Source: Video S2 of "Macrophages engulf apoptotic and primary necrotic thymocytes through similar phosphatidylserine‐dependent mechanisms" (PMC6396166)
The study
The authors feed dead mouse thymocytes to mouse bone marrow-derived macrophages in culture and compare how apoptotic and necrotic cells are handled. Apoptosis is induced by 24 h without serum; necrosis by heat (55 °C, 20 min) or hydrogen peroxide. The caption does not say which necrotic treatment was used here.

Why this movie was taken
To watch living macrophages offered both kinds of dead cell together. It is a single-panel confocal time-lapse. Macrophages are red (CMTMR dye), apoptotic thymocytes green (CFDA-SE dye), necrotic thymocytes blue (a deep red tracker dye, shown as blue). Thymocytes were added immediately before imaging, at 5 per macrophage. Images were taken every 10 s at 140 nm per pixel and exported at 16 frames per second, about 160 times real speed; the file seems to contain repeated frames. The view is a cropped region of interest. No clock or scale bar is visible in the first and last frames.

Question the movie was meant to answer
How do macrophages interact with apoptotic and necrotic thymocytes present at the same time, and if any are taken up, where on the macrophage does this happen?

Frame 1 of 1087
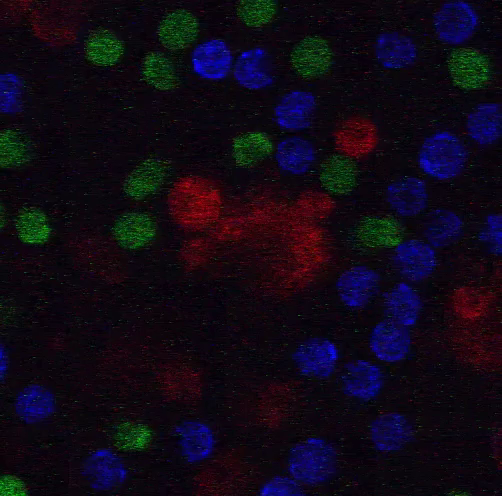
Bone marrow-derived macrophages are professional phagocytes, here offered two kinds of dead thymocyte at once. From other work, apoptotic cells keep their membrane largely intact while exposing phosphatidylserine, which macrophages bind directly or through bridging proteins before actin-driven engulfment. Necrotic cells have leaky membranes, so they can expose inner-leaflet phosphatidylserine and other internal ligands as well. The experiment asks whether one macrophage handles both alike, and whether each is captured and internalised at the same part of its surface.

At this point the encounter has barely begun. The CMTMR-labelled macrophage in the centre is spread and irregular, with lobes toward its neighbours, while other macrophages are only faint, probably because much of their flattened body lies outside this optical plane. Compact, strongly labelled round CMTMR bodies may be rounded macrophages or raised parts of them. Thymocytes of both kinds are still whole and mostly separate, with necrotic cells more numerous here; their tracker is patchy, often stronger at the edge, whereas CFDA-SE fills apoptotic cells more evenly. One apoptotic thymocyte lies against the central macrophage's upper lobe and another just off its flank, but proximity in one plane does not prove binding. No thymocyte is clearly inside a macrophage yet.

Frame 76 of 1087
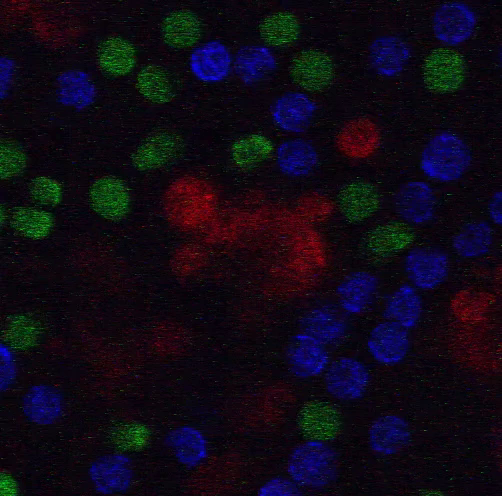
The dead thymocytes are still mainly settling and drifting, and no macrophage has visibly captured one after about 1 minute (six distinct images at the stated 10 s; the file repeats each one, so longer only if images were dropped on export). The apoptotic thymocyte that lay against the central macrophage's upper lobe has slipped off it toward the macrophage's upper side, so that early contact was not a firm tether, at least in this plane. Its neighbour has also shifted outward, and another apoptotic cell beside the rounded CMTMR-labelled body has moved away. Thymocytes of both kinds have newly appeared in the plane, probably as recently added cells sink.

A few cells of each kind near the macrophage's upper side have barely moved. They may be lightly stuck to the dish or to thin macrophage membrane outside this plane, so immobility alone does not show receptor binding. The macrophage itself is alive and remodelling modestly: its lower lobe has become rounder and more distinct, without forming a recognisable cup around any thymocyte.

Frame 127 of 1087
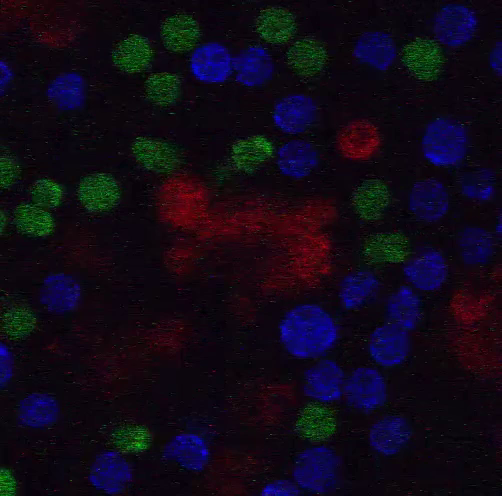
By about 1.7 minutes (counting distinct images at 10 s), thymocytes are still arriving and rearranging, and no macrophage has visibly engulfed either kind. Just below the central macrophage, a faint necrotic cell becomes a large, sharply outlined sphere within about half a minute, then stays stable while two necrotic neighbours end up displaced away from it. It probably settled into the optical plane and nudged them aside. Swelling through its leaky membrane is possible, but its simultaneous gain in signal fits settling better.

The central macrophage is remodelling gently: its upper lobe shifts outward, its opposite flank broadens slightly, and its small lower lobe blurs again, so the earlier rounding was not a step toward a phagocytic cup. The upper lobe now lies close to an elongated apoptotic thymocyte, and faint CFDA-SE signal appears near the macrophage's upper edge. This could be another thymocyte or fragment entering the plane; neither closeness nor faint signal establishes capture.

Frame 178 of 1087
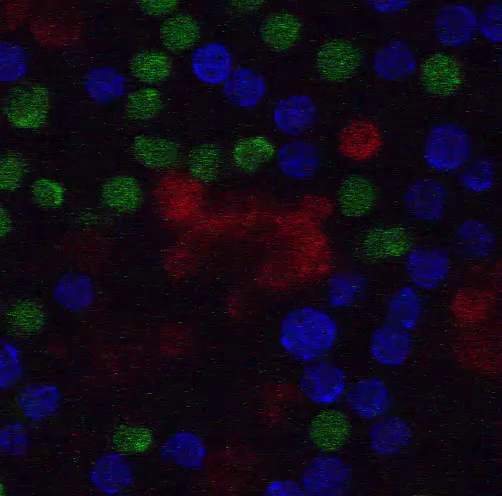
By about 2.3 minutes (counting distinct images at 10 s), apoptotic thymocytes are gathering at the central macrophage's upper edge, though none is visibly engulfed. The faint CFDA-SE signal there resolves early into a whole thymocyte, so it was an arriving cell rather than a fragment. It comes to rest between two apoptotic neighbours, close to the upper lobe. Those neighbours hold position while many loose thymocytes of both kinds drift in the same direction, which favours tethering, although adhesion to the dish remains possible.

The apoptotic cell on the outer flank approaches the lobe with that drift, so its approach needs no active pull. On the opposite flank, one apoptotic and one necrotic cell edge toward the macrophage against the drift; thin processes outside this plane could be drawing them in, but local flow could too.

An apoptotic cell near the faint neighbouring macrophage leaves focus, and faint CFDA-SE signal later appears closer to that macrophage. If it is the same cell, it probably changed depth; capture is unproven.

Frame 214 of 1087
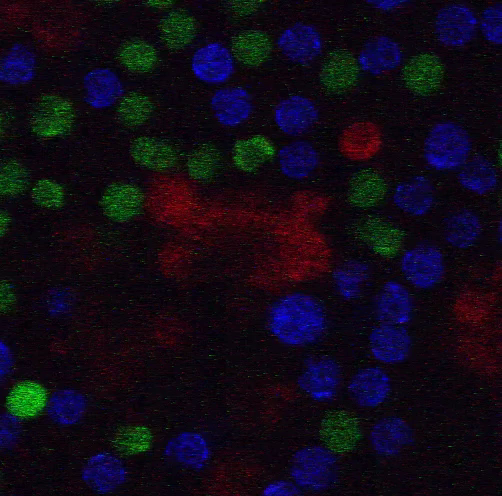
By about 2.8 minutes (counting distinct images at 10 s), the central macrophage has brought its own edge up to an apoptotic thymocyte, although it still engulfs nothing visibly. Its upper lobe gradually extends outward and closes the gap to the apoptotic cell on its outer flank, which itself shifts only slightly. Drift brought that cell close earlier; this last step is mostly macrophage protrusion, probably actin-driven. It may be exploratory, since no cup forms.

The three apoptotic cells along the upper edge barely move while several others shift, so tethering remains plausible. Two necrotic cells nearby are equally stationary, however, so this stillness is not specific to apoptotic cells.

On the opposite flank, the nearest apoptotic cell backs away, weakening the idea that hidden processes were reeling it in. The large necrotic sphere, steady at first, later steps toward the macrophage's underside; contact outside this plane or local flow could explain that. The CFDA-SE signal by the faint neighbouring macrophage becomes diffuse, leaving capture there unsupported.

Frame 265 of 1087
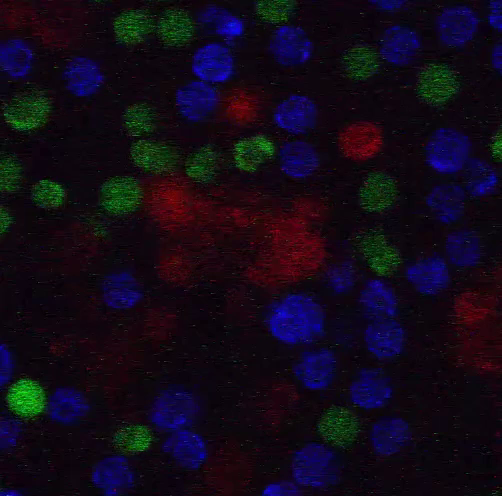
By about 3.5 minutes (counting distinct images at 10 s), the central macrophage still shows no engulfment, but its contact with the apoptotic thymocyte at the upper lobe persists. The lobe neither withdraws nor wraps around it, so recognition or adhesion without a cup is possible. Elsewhere the macrophage reshapes: the bridge along its upper edge and the opposite projection become weaker and more diffuse, through retraction or a change in height.

The apoptotic cells along the upper edge stay put as looser neighbours drift, which favours tethering. On the opposite flank, an apoptotic cell creeps closer, then jumps away late, as flow would do to an unbound cell. A dim necrotic cell edges toward the macrophage's lower flank and fades, probably leaving focus.

The diffuse CFDA-SE signal by the faint neighbour briefly sharpens into a small patch, then fades, fitting a fragment or cell cap crossing focus better than established uptake. Late on, a small CMTMR body appears among the necrotic cells above; its origin is unclear.

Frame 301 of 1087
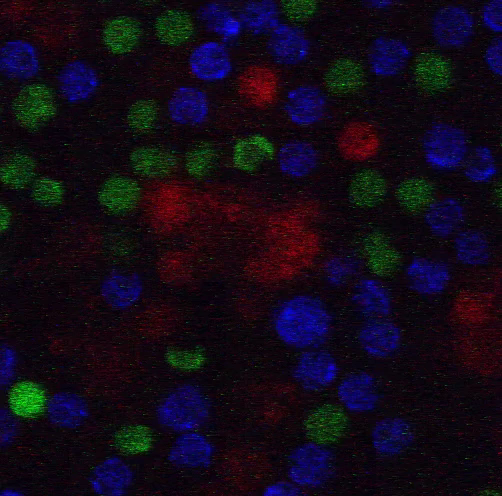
By about 4 minutes (counting distinct images at 10 s), the central macrophage keeps its upper-lobe contact with the apoptotic thymocyte but still forms no cup. The apoptotic cells along its upper edge hold their places, as does the necrotic cell beside them, so stable association still shows no clear preference and no step to uptake. The lobe on the opposite flank draws in slightly, while the large necrotic sphere edges away from the macrophage.

The small CMTMR body above expands early into a bright, thymocyte-sized disc as its two necrotic neighbours separate. It is probably a rounded cell or detached macrophage fragment moving through the optical plane and pushing between them, rather than a macrophage engulfing them.

A new apoptotic thymocyte appears below the macrophage, first as a faint disc, then as a crescent; another arrives late on the opposite flank. The crescent's missing CFDA-SE could reflect apoptotic compartment changes or an unseen neighbour, and no CMTMR rim indicates a cup. Near the faint macrophage, CFDA-SE signal becomes a dim, cell-sized disc, favouring a thymocyte changing depth over a fragment.

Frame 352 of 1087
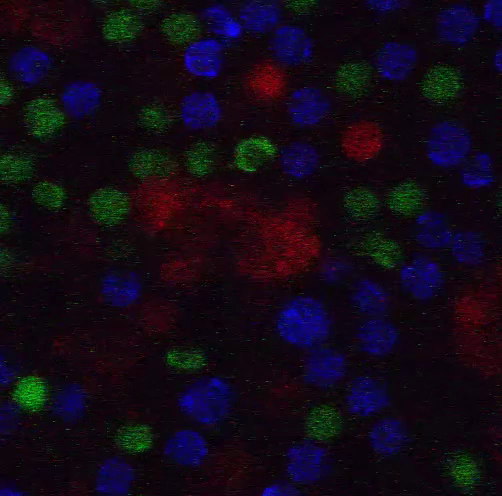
By about 4.7 minutes (counting distinct images at 10 s), the central macrophage still engulfs nothing visibly, but its contact with the apoptotic thymocyte at the upper lobe has become more informative. The lobe extends gradually outward while that thymocyte moves ahead of it and slides down its side. A slight gap opens late and closes again. Loose thymocytes of both kinds farther out drift the opposite way, toward the macrophage, so flow explains this paired movement poorly. The lobe is probably pushing the thymocyte or carrying it by adhesion, without wrapping it.

The other apoptotic cells along the upper edge hold position against the drift, again consistent with tethering, but so does the adjacent necrotic cell. On the opposite flank, two apoptotic cells come nearer and then partly fall back, as weakly held cells would.

Below the macrophage, the crescent-shaped apoptotic cell fills out into an oval with a dim centre. This favours a CFDA-SE-poor compartment crossing the plane over permanent loss of part of the cell.

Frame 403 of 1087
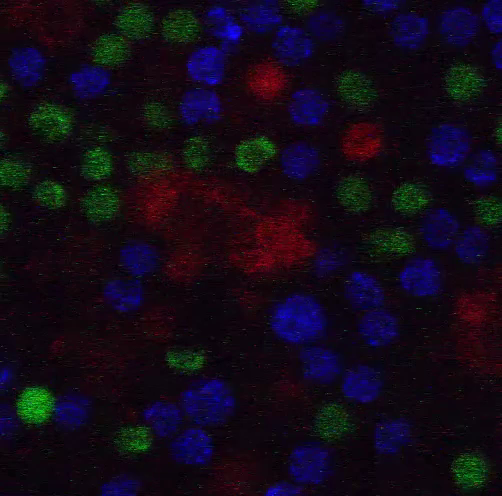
By about 5.3 minutes (counting distinct images at 10 s), thymocytes of both kinds are still accumulating around the central macrophage, and none is visibly engulfed. Midway through, an apoptotic thymocyte appears almost whole just beyond the upper-lobe thymocyte and then stays there. Late on, a necrotic thymocyte emerges beside the lower lobe. Both probably sank into this plane, since neither is seen approaching within it.

The upper-lobe thymocyte shifts farther outward, and a narrow gap opens and persists, so adhesion there looks weak or lies outside this plane. The thymocyte at that lobe's upper border dims slightly and flattens against it, while CMTMR begins to creep up to it. This could be the start of capture at another depth, but it also fits a cell leaving focus, as no CMTMR rim surrounds it.

On the opposite flank, the macrophage draws in and becomes more angular, probably through cortical actin remodelling. Along the upper edge, the ring-like apoptotic cell fills in without moving away, consistent with rotation or a small depth change.

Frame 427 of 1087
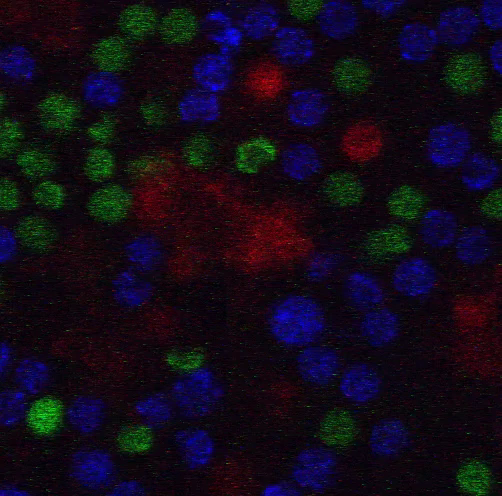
By about 5.7 minutes (counting distinct images at 10 s), the macrophage's upper lobe and its apoptotic neighbours have come closer together, though no thymocyte is clearly engulfed. The cell on the lobe's outer side moves back and closes the gap, so the earlier separation was not a lasting detachment. The dim thymocyte at the lobe's upper border now has CMTMR signal along part of its edge, as the macrophage's whole upper edge starts to spread outward. This could be membrane starting to wrap the cell, but without a complete rim, overlap in depth remains possible.

Cells of both kinds also approach from the opposite flank, including an apoptotic thymocyte and the dim necrotic cell beneath it. A single uniform flow would not bring cells in from both sides; local currents, crowding or hidden processes could. Meanwhile, new thymocytes of both kinds enter the plane nearby.

Along the upper edge, the ring-like apoptotic cell regains its dim centre, supporting a reversible rotation or depth change. The large necrotic sphere stays put.

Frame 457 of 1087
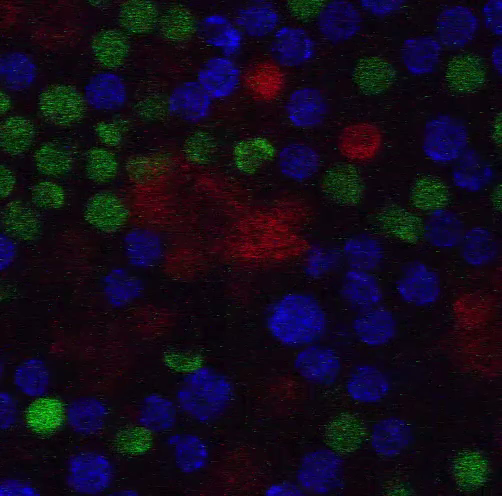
By about 6 minutes (counting distinct images at 10 s), the central macrophage is spreading its upper edge outward and onto an apoptotic thymocyte, its most promising contact, though nothing is visibly engulfed. CMTMR over the flattened cell at the upper lobe's border rises to at least twice its earlier level, while the cell's CFDA-SE stays steady, so the overlap grows without loss of focus. The rim is not closed, so membrane above or below the cell is as likely as capture. Its neighbour on the outer side slips slightly along and away from the lobe.

On the flank facing the large necrotic sphere, the dim necrotic cell sharpens and strengthens as the macrophage edge becomes a blunt point almost touching it. Early recognition is possible, but settling would also raise its signal, and no cup forms. A second necrotic thymocyte appears abruptly beside it, almost whole, so it probably sank in.

The apoptotic cells that had approached this flank now move away again, which fits loose cells carried by local currents. The ring-like apoptotic cell opens into a notched shape, again fitting rotation or a depth change.

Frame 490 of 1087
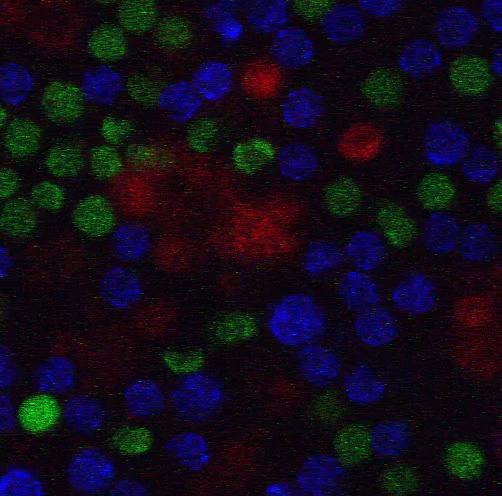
By about 6.5 minutes (counting distinct images at 10 s), the central macrophage is extending its upper lobe and upper edge outward together, still without visible engulfment. The apoptotic thymocyte on the lobe's outer side shifts first, and the lobe then advances and rounds up to restore close apposition. This order fits the lobe following a loosely held cell better than pushing it. Actin-driven protrusion is likely, but no cup forms. The flattened apoptotic thymocyte on the upper border keeps its CFDA-SE signal under the overlapping CMTMR, so it has not left focus; partial wrapping is possible, but no rim closes. Another apoptotic cell on the upper edge, which had long held still, now moves outward just ahead of the spreading edge, as if pushed or carried by it.

On the opposite flank, the macrophage's blunt point draws back while the adjacent necrotic thymocyte fills out into a complete disc. This weakens the earlier idea of recognition there and favours settling.

Below, one apoptotic thymocyte gradually enters focus and another appears suddenly late, between the crescent-shaped cell and the large necrotic sphere. The notched apoptotic cell returns to a ring, consistent with reversible rotation or depth change.

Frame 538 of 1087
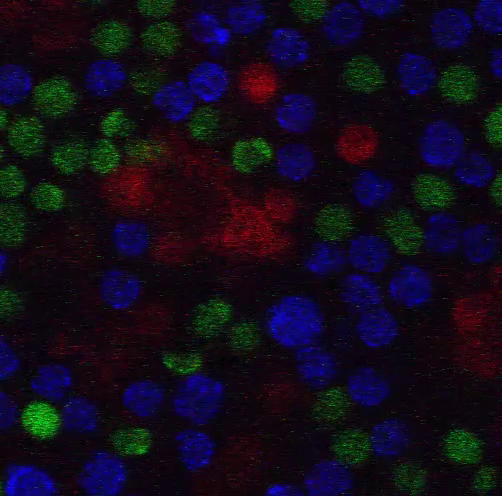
The central macrophage loses its longest-followed target without engulfing it, by about 7 minutes (counting distinct images at 10 s). The apoptotic thymocyte beside the upper lobe stays in place at first, then abruptly leaves the plane; faint CFDA-SE signal lingers nearby and fades. No CFDA-SE appears within the lobe and no cup preceded the loss, so the cell probably detached or was carried out of focus. Uptake at another depth cannot be excluded, but this argues against the firm adhesion suggested earlier.

The flattened apoptotic thymocyte at the lobe's upper border remains at steady signal, still overlapping CMTMR without a closed rim, so it is now the better candidate for capture there. Beside it the macrophage's upper edge keeps spreading, and an apoptotic cell ahead of it moves almost 2 µm outward while the ring-like cell next to it stays put, so the edge is probably pushing or carrying that cell.

On the opposite flank, the macrophage shapes a rounded protrusion, probably by actin remodelling, but no thymocyte touches it visibly. The nearest apoptotic cell shifts past abruptly without making contact, and a necrotic cell then appears farther out, probably by settling. Below, the recently arrived apoptotic oval reorients, and another apoptotic cell enters focus beside it.

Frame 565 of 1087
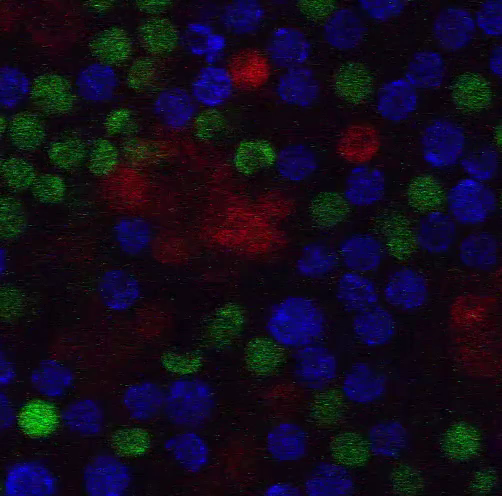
By about 7.5 minutes (counting distinct images at 10 s), the central macrophage spreads a dim, broad sheet over its upper edge, advancing roughly 2 to 3 µm toward the dead cells there, while it reabsorbs its latest protrusion on the opposite flank. Actin-driven lamella extension is likely, though a height change could look similar. The sheet now reaches toward a necrotic thymocyte as well as the apoptotic ones. On the flank facing the dense cluster of dead cells, the rounded lobe broadens and merges back into the body, and cells near and far drift the same way, so no active pull is needed.

At the upper lobe, the flattened apoptotic thymocyte keeps its place under CMTMR, with only a slight loss of CFDA-SE and no closed rim. Beside that lobe, faint CFDA-SE signal briefly returns and fades outside the macrophage, which supports the lost thymocyte having changed depth.

Necrotic thymocytes appear at three separate sites away from the macrophage, probably by settling. Below it, two neighbouring apoptotic cells shift and separate. The small CMTMR body above moves against a necrotic cell, but a neighbouring necrotic cell moves similarly, favouring passive contact.

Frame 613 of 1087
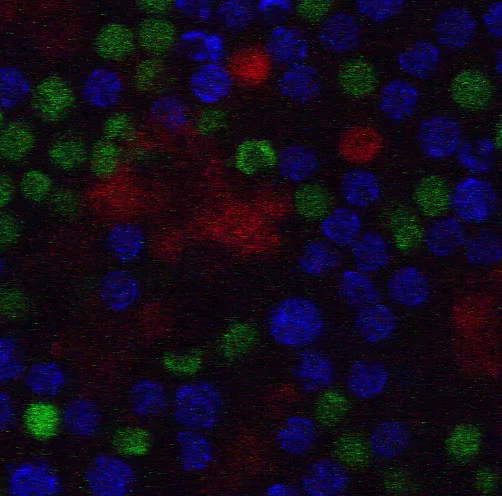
By about 8.2 minutes (counting distinct images at 10 s), the central macrophage has spread over the flattened apoptotic thymocyte at its upper border, which is losing signal there. CFDA-SE falls by nearly half in under a minute while apoptotic cells elsewhere keep theirs, and CMTMR forms an arc around its outer side. The dim remnant now lies within the macrophage's outline, next to a CMTMR-poor pocket. This is the strongest sign of possible uptake so far, but the rim stays weak toward the cell body, and a thymocyte slipping out of focus under or over the sheet would look similar. The pocket could equally be the nucleus. Nearby, a necrotic thymocyte dims as CMTMR covers its edge, and an apoptotic one beside it also weakens, so the sheet meets both kinds alike.

The upper lobe broadens outward, probably by actin-driven protrusion, while a faint apoptotic cell passes in and out of focus beside it.

On the opposite flank, an apoptotic thymocyte advances, partly retreats, then comes up to the macrophage's edge. A necrotic cell settling behind it may have nudged it inward, and no cup has formed. Below, one apoptotic cell abruptly leaves the plane and its oval neighbour shifts toward the vacated space, so both remain loosely held.

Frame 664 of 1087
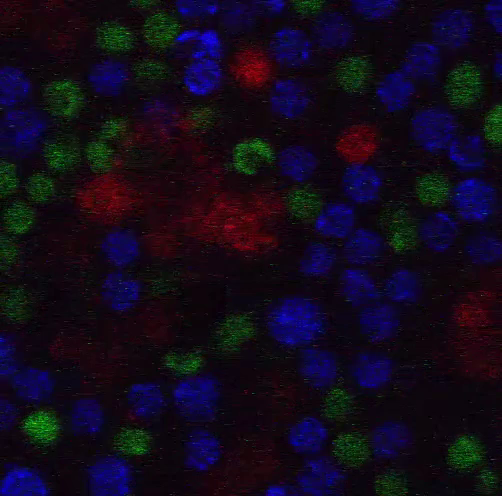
By about 8.8 minutes (counting distinct images at 10 s), the central macrophage still shows no completed uptake, but a weak CFDA-SE remnant of the flattened apoptotic thymocyte persists inside its outline, with CMTMR along its outer side. Shallow capture and a cell dimmed by a change in depth both fit. The upper lobe rounds up and shifts outward while the rear flank draws in, so the whole cell is moving that way. CMTMR weakens between lobe and body, through thinning, a height change or a nucleus there.

The two apoptotic thymocytes above the lobe stay in place, which keeps tethering plausible, but neither gains a rim or cup; the faint one beside the lobe vanishes early, probably out of focus. Along the upper edge, a necrotic thymocyte keeps fading where it overlaps CMTMR, and the apoptotic one beside it also stays weak. Without a cup, macrophage membrane above or below these cells is as likely as capture.

On the opposite flank, the apoptotic thymocyte edges inward as the macrophage margin draws back slightly. The necrotic cell behind it moves likewise, favouring passive crowding. Elsewhere, a large necrotic thymocyte fades in beyond the upper lobe, consistent with continued settling.

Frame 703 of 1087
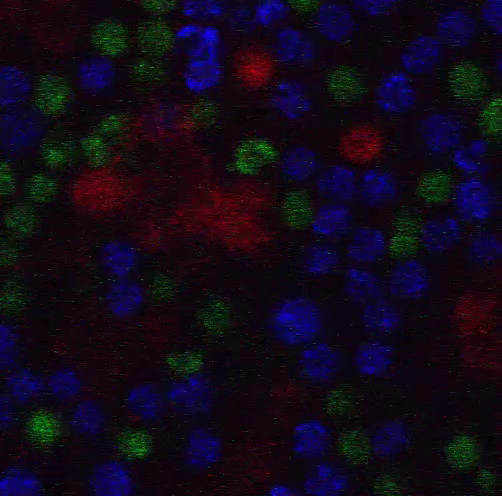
By about 9.3 minutes (counting distinct images at 10 s), the central macrophage may be surrounding the fading necrotic thymocyte at its upper edge. CMTMR strengthens around this cell while a dim remnant of its tracker persists among it. That makes shallow capture somewhat more plausible than before, but the rim is patchy and unclosed, and macrophage membrane above or below the cell would look similar. The weak apoptotic thymocyte beside it changes little.

The upper lobe keeps creeping outward, probably by actin-driven protrusion, while the two apoptotic thymocytes above it shift slightly the same way. This fits a loose attachment, although no cup forms.

On the opposite flank, the macrophage margin softens and draws back, so the adjacent apoptotic thymocyte, now a narrower oval, is left with a small gap. Behind it, a new necrotic cell sharpens into view as its neighbour moves inward, supporting passive crowding by settling cells. Below, an apoptotic thymocyte gradually approaches the macrophage's underside, away from the large necrotic sphere, without visible contact.

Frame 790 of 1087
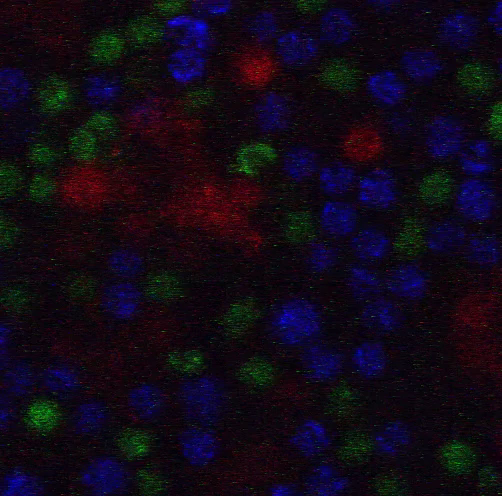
By about 10.5 minutes (counting distinct images at 10 s), the central macrophage keeps shifting as a whole toward its upper-lobe side, without confirmed uptake; its outline has now moved about 14 µm since the start. The lobe advances steadily, while the opposite flank draws in, mostly late, leaving a narrow tail. Protrusion at one end with retraction at the other suggests actomyosin-driven migration, though a height change could contribute.

The dim necrotic thymocyte among CMTMR at the upper edge moves the same way, as do the apoptotic cells above the lobe. Two cells just beyond them stay put or move oppositely, so uniform flow is unlikely and attachment of both kinds gains support. Yet a necrotic pair farther along the upper edge also shifts, so local drift remains possible. The overlapped necrotic cell, still without a closed rim, is the best capture candidate. The weak remnant of the flattened apoptotic cell appears to slide out to the macrophage's margin, which weakens the case that it was engulfed.

At the retracting flank, the apoptotic thymocyte slips along the margin and fades, arguing against capture there. Below, the one that had neared the underside returns toward the large necrotic sphere, so that approach was not attachment, and another apoptotic cell settles into focus nearby.

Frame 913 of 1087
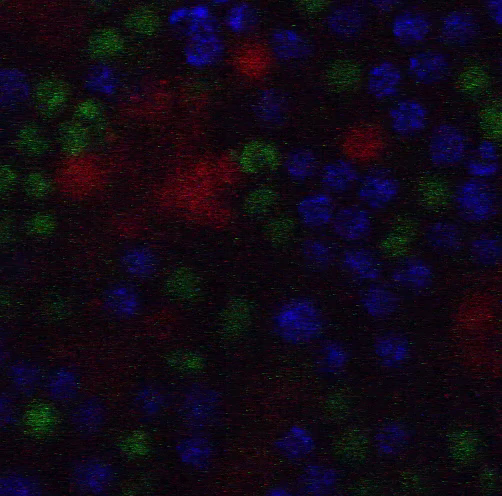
By about 12.2 minutes (counting distinct images at 10 s), the central macrophage has continued to migrate toward its upper-lobe side, still without confirmed uptake. Its narrow tail shortens gradually and disappears while the body shifts forward and becomes more compact. The large necrotic sphere and the rounded CMTMR body beyond the retracting flank barely move, so field drift cannot explain this; rear retraction by actomyosin is likely. The two apoptotic thymocytes above the lobe shift with it, strengthening the case for loose attachment.

At the upper edge, the overlapped necrotic thymocyte dims further, to a trace, while CMTMR persists there. Its trace travels outward with the advancing edge, so the cell is being carried or displaced rather than simply lost; no closed rim forms. The apoptotic cell beside it, pushed ahead of the same edge, also dims well beyond general bleaching.

On the opposite flank, the macrophage pushes a corner up to the ring-like apoptotic thymocyte, which hardly moves: contact is plausible, but no cup forms. Below it, an apoptotic cell fades into focus early, probably by settling beside the retracting margin. Apoptotic and necrotic neighbours both edge inward, favouring passive movement over selective recruitment.

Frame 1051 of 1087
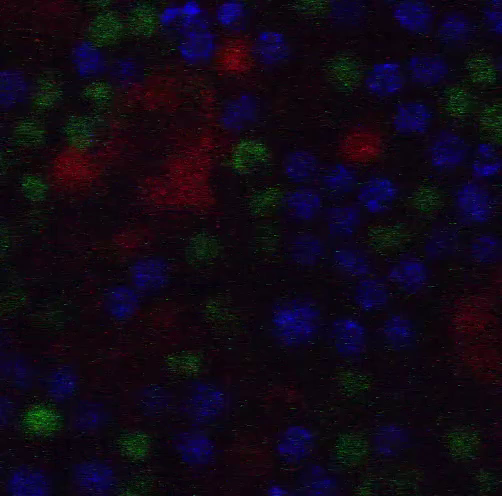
By about 14 minutes (counting distinct images at 10 s), the central macrophage has drawn in the flank that had reached the ring-like apoptotic thymocyte, opening a gap without visible uptake. The thymocyte shifts only slightly toward the macrophage, so the earlier contact was not a lasting capture. The body moves a little farther, while CMTMR strengthens along its retracting side into a straight margin joining the upper edge. Actomyosin contraction with spreading or thickening above could produce this.

The necrotic thymocyte at the upper border emerges from under or over the macrophage. Its faint trace moves outward without a break and regains signal as the CMTMR over it falls to background, ending as a disc beyond the edge. It is probably the former candidate, so its dimming was a change in depth, not lasting uptake; a new arrival is less likely. The apoptotic cell beside it fades almost completely where CMTMR now overlaps it, through loss of focus or shallow capture.

Another necrotic thymocyte nears the retracted margin and gains signal. The small CMTMR body and a necrotic cell above drift the same way but only about half as far, so drift explains part of this approach. Below, an apoptotic thymocyte approaches, then stalls. The apoptotic cells above the lobe rearrange but remain, without a cup.

